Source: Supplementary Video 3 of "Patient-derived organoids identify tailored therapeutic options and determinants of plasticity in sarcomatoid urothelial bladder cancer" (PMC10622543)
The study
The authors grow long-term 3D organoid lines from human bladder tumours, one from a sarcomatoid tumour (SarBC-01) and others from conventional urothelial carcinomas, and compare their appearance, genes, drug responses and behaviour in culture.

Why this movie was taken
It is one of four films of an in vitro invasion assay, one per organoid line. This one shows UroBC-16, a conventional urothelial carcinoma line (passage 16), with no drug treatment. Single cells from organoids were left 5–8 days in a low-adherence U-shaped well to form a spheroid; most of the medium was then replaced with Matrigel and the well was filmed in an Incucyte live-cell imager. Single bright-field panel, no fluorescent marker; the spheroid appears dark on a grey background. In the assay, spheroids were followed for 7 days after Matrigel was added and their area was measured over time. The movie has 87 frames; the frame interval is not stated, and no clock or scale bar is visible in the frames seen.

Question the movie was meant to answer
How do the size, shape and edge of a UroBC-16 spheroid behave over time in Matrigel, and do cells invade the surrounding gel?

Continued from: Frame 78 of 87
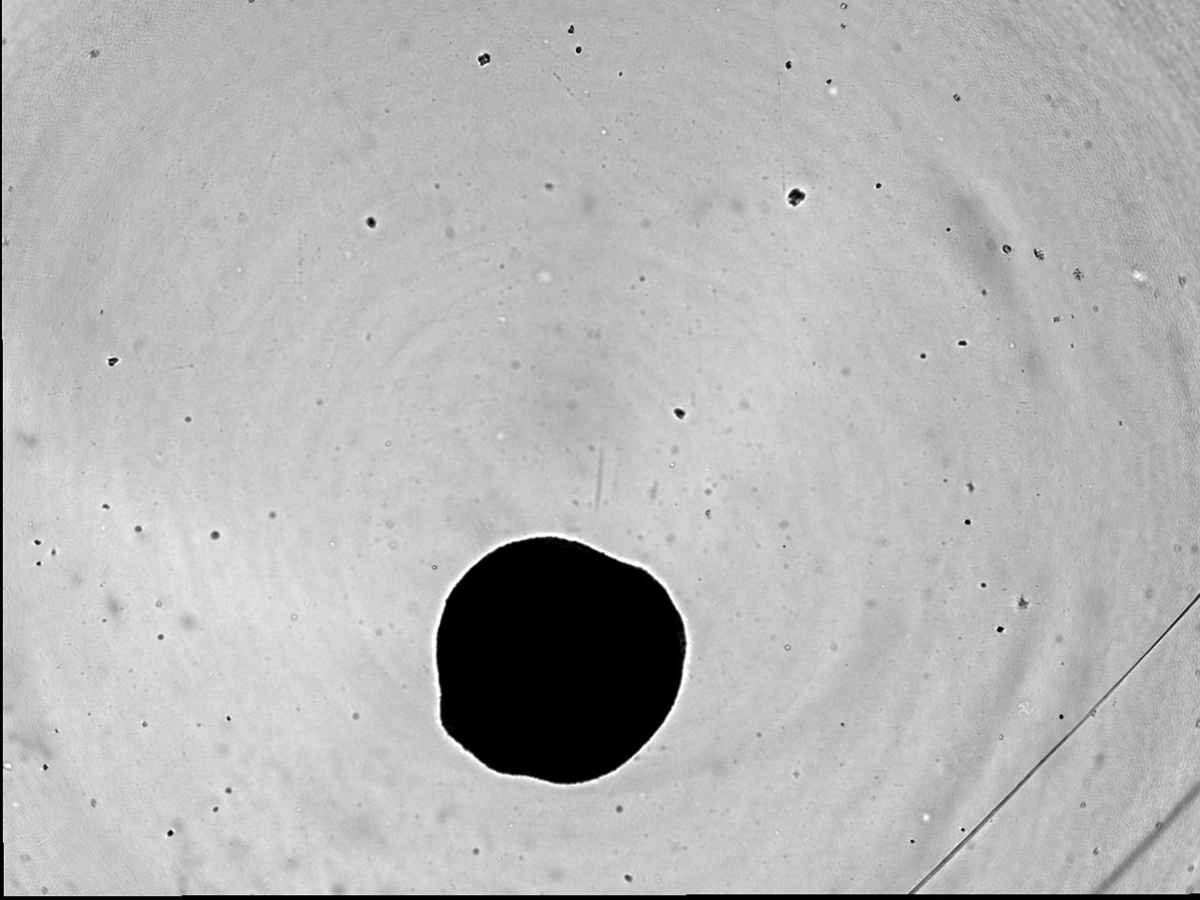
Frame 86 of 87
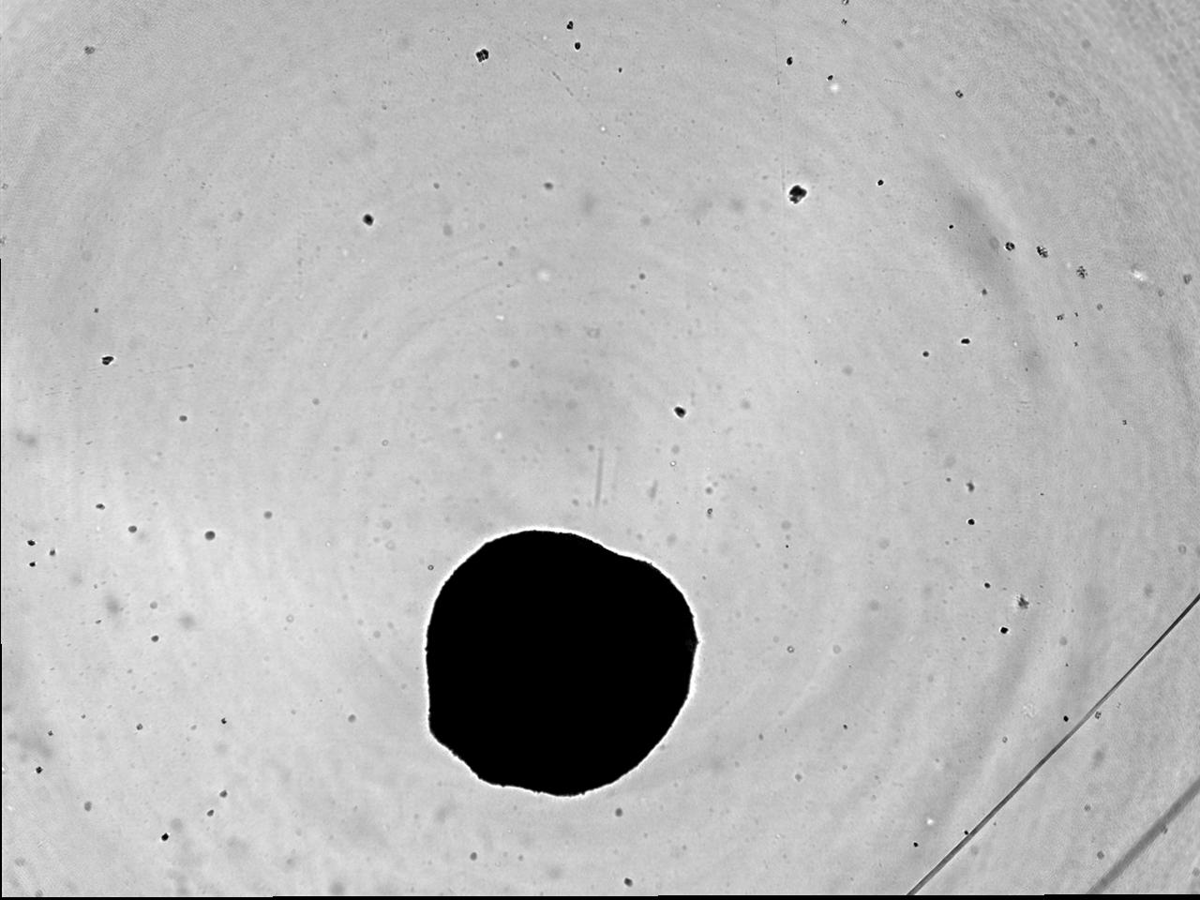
The UroBC-16 cells are still enlarging one cohesive spheroid at an almost undiminished pace: over this shorter interval diameter rises by 8% and projected area by about 17%, so the per-frame rate nearly matches the previous interval. Over the film so far, diameter has grown about 2.5-fold and area roughly sixfold. If thickness kept pace, volume rose about 15-fold, equivalent to nearly four doublings, which swelling or flattening alone would hardly explain; proliferation probably dominates.

The surface cells now make a rougher edge, with fine cell-sized bumps returning on several flanks, mostly in the last few frames. The earlier smoothing was therefore not lasting. Cells rounding for division, locally loosened junctions or dying cells being shed could cause this. One tiny point emerges on the side roughly opposite the shoulder over the last three or four frames. It might be a very early protrusion or adherent debris, but similar points on this flank earlier vanished within a few frames, and this one has not been followed long enough to tell. The shoulder stays about as prominent and the indentation is marginally deeper, but no strand, elongated bud or detached cell enters the Matrigel. Through the film, this line shows expansive growth without clear invasion.

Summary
UroBC-16 cells behave as a cohesive, expanding tissue. They start as a compact spheroid with small surface bumps (frame 1) and remain one mass as its diameter increases about 2.5-fold and its projected area roughly sixfold by frame 86. If thickness kept pace, volume rose about 15-fold, so proliferation with daughter cells remaining attached is the likely driver. Swelling or flattening may contribute, but neither divisions nor junctions are labelled.

Growth is gradual throughout and close to exponential. Diameter gains about 29% over frames 1–23 and 26% over each of the next two 22-frame intervals, while the margin moves faster overall. The mass becomes almost wholly opaque by frame 34, probably through thickening or denser packing, which hides core viability.

The outer cells form a smoother outline by frames 34–45, though a focal shift may exaggerate this. From about frame 45 the flanks advance unequally. A blunt shoulder is clear by frame 67, a shallow indentation by frame 78 and a finely rough edge by frame 86. Frame intervals are not given; if the film spans the 7-day assay, they would be about two hours, and volume would double in very roughly two days.

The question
The movie answers this clearly for size and outline, but partly for invasion. The spheroid enlarges continuously (frames 1, 23, 45, 67 and 86) and changes from nearly circular to gently lobed (frames 67–86). Its boundary stays sharp, and no strands, elongated buds or detaching cells visibly enter the gel. The rising area therefore reflects expansion, not demonstrated invasion. The same paper's film of the sarcomatoid line SarBC-01 shows branching strands around the mass from its first frame and separate spindly cells beyond it later, so this assay can show invasion when it is plain. The UroBC-01 and UroBC-22 films show mainly compact or lumpy growing masses. The UroBC-16 shoulder stays broad, and the tiny late point roughly opposite it is unresolved. Single bright-field projections could miss fine protrusions or cells hidden above or below the opaque mass, and one spheroid cannot establish how the line usually behaves.

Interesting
First, the margin advances faster as the spheroid enlarges, by nearly twofold between the first and last intervals. In other spheroids, proliferation is concentrated near the boundary (PMC7455028), and a layer of fixed depth would advance at constant speed. The acceleration argues against that here and could mean division extends deep into the mass. Confidence is high for the acceleration, low for the cause. EdU pulses, cleaved caspase-3 and a hypoxia marker in cleared spheroids or sections would test it.

Second, the shoulder grows more prominent from frames 56 to 78 and the indentation deepens, with the shoulder advancing about twice as far as the slowest flank. In other spheroids, division falls where the gel presses harder (PMC2645686). Gel resistance, local division or adhesion, or an early collective bud could explain the shape. Confidence is high that the lobing is real, low for its cause. Three-dimensional imaging of E-cadherin, actin, keratin-14 and Ki-67, repeated in gels of different stiffness, would help.

Third, specks drift outward, after frame 56 often as far at a distance as nearby, while marks on the well hardly move. The spheroid may push the gel, but swelling or creep probably adds to this. One remote cluster gains a lobe between frames 45 and 56, then enlarges no further; it may hold dividing UroBC-16 cells or may simply have opened or turned. Confidence is moderate to high for gel movement, low for cluster identity. Embedded beads with a cell-free control, and nuclear-labelled cells, would test these.

